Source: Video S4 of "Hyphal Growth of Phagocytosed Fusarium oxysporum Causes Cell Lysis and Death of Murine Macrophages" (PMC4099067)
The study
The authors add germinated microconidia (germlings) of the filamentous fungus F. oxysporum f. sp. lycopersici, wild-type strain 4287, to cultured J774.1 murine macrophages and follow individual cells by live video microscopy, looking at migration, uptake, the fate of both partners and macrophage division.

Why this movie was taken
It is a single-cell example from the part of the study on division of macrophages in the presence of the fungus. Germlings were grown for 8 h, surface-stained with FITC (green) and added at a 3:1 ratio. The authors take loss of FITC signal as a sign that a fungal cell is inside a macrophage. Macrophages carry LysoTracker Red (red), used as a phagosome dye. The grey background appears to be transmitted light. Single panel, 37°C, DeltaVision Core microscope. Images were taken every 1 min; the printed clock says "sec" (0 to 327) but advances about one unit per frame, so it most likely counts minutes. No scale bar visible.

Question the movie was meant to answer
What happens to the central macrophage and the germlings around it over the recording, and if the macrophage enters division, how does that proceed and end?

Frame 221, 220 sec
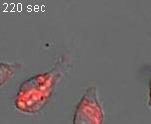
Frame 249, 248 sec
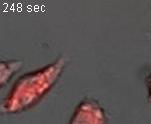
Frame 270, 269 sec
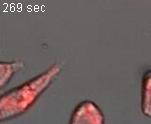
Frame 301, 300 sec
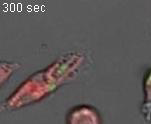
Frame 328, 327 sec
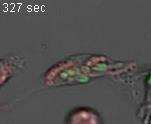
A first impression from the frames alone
Several swallowed fungal bodies regain FITC together as LysoTracker around them falls, suggesting abrupt loss of acidity. Seen: at clock 317 the cluster is strongly LysoTracker-positive. Between 324 and 325 several rounded bodies in it become FITC-positive, and by 327 LysoTracker around them has dropped while beaded granules along the rim remain. A stationary particle beside the cell's old position looks nearly the same at 308, 317 and 327, which argues against a large focus shift. Established: acid quenches fluorescein and LysoTracker needs low pH, so opposite changes in one place fit a pH rise. Inference: several bodies changing within one frame suggests that they share one compartment, or that membrane damage spreads quickly between neighbouring ones. The cell was still crawling, so this would be loss of control before any visible death.

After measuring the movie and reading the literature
Swallowed fungi lose acid surroundings before macrophage bursts
Within one minute, two fungal bodies inside a still-crawling macrophage regain their green dye while the red acid dye around them falls, most likely because the compartment holding them stopped being acidic while the cell was still in one piece.

What could not be tested comes first: there is no ratiometric pH dye, raw stack, membrane-damage marker or death dye, and the movie stops two minutes after the event. The cause and this cell's fate are therefore inferred or unknown.

A macrophage holds swallowed fungi in acidic compartments. Acid dims fluorescein on the fungal wall and LysoTracker needs acid, so a compartment that loses its acid should turn from red to green. That is what the first reader reported, and it is there. Both bodies that could be tracked in the rear cluster had no measurable FITC to frame 325 and were green at 326. Between frames 325 and 328, which have the same whole-field red, LysoTracker at the two bodies fell by 54% and 44%. FITC in the rest of the field was flat, and sharpness of the bodies and of the stationary particle was unchanged. Focus, fresh uptake and scaling are unlikely.

Some measurements weaken the red half of the claim. Field-normalised red is unstable, and against earlier frames the fall is only about 15-30%. Red also fell at the front body, which showed no FITC change. The bright red at clock 317 is partly gain.

Abrupt FITC return appears in 5 of 8 macrophages examined, in two independent fields, since S3 and S4 are crops of S1. In 3 of 8 the returns were staged. In this cell two other bodies turned green 35-45 minutes earlier and it kept crawling. In S2 a group of germlings turned green at frame 197; cell-wide red halved 27 minutes later, shortly before the bubble. A third cell showed two steps 34 minutes apart. Against this, both S3 daughters showed FITC return with or after a bleb or halo, so early return is not a rule.

The best reading is local loss of acidity in a fungus-holding compartment of a still-intact cell, probably from a tear made by hyphal growth. Pump failure, fungal products and the very start of lysis remain possible, and a shared compartment is unresolved.

The source paper reports FITC return in Video S2 as accompanying rupture, without the LysoTracker change or the delay. In Candida albicans, sudden phagosomal pH rises and rupture from hyphal growth without host lysis are established (PMC6134096). What is left as new is a Fusarium case with staged losses, dated against lysis in one cell only. A census from the raw data, timing first FITC return against lysis with a damage reporter, would settle it.

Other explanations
1. Focus or motion (0.04). For: single plane, crawling cell. Against: sharpness and particle unchanged, bodies visible beforehand.
2. Display scaling or codec (0.05). For: red gain swings, blocky chroma, unstable normalised red. Against: FITC elsewhere flat, red gain rose at the step, same step in two separately coded files.
3. Start of whole-cell lysis (0.12). For: the authors tie FITC return to rupture; in S3's right daughter FITC return, red loss and a bleb come almost together at 303-304, and in S3's left daughter a halo is visible at about 280, before FITC rises at 283-284; red also falls at the front body here; no integrity dye; movie ends 2 min later. Against: rim red held for 325-327, outline intact, ruffling.
4. Freshly engulfed bright germlings (<0.02). Against: both bodies tracked inside as FITC-negative from frame 308.
5. LysoTracker bleaching (<0.03). Against: it would not raise FITC.
6. pH rise without a tear, such as proton-pump failure or fungal products (about 0.3 of the pH explanation): not excluded.

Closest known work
Nearest, opened: PMC6134096, Candida albicans in RAW macrophages. Same: sudden phagosomal pH rises during hyphal growth, first transient then irreversible, rupture shown by sulforhodamine loss, breaks not associated with macrophage lysis (cells largely PI-negative at 4 h). Differs: Candida; ratiometric pH; traces of separate phagosomes. Left as new: a Fusarium example, two bodies switching in the same minute, and staged losses in one cell.
PMC4324242 (opened): same dyes and J774.1 cells with Candida; phagosome maturation and macrophage rupture; no such step in the passages read.
PMC3272006 (opened): Aspergillus conidia, acidification against escape; fixed-time LysoTracker.
PMC10581180 (a check gave only the header; abstract opening seen): phagosome integrity loss with Candida hyphae.
PMC6199499 (not opened): commentary on PMC6134096.
One Fusarium search returned no Fusarium phagosome-pH paper; that is a limited search.

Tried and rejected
- Fixed-box registration drifted in early frames; replaced by per-body tracking. Only its field references and last frames are used.
- Clock 317 as red baseline: rejected, gain halved between frames 318 and 321.
- Red normalised to the field as main evidence: demoted, its baseline is unstable; the gain-matched frames 325 and 328 are used.
- S1, S3 and S4 as independent movies: rejected, one field.
- "Every cell steps abruptly": rejected, 3 of 8 do not.
- "FITC return always precedes lysis": rejected, the two S3 daughters go against it.
- One shared compartment as fact: rejected, not resolved.

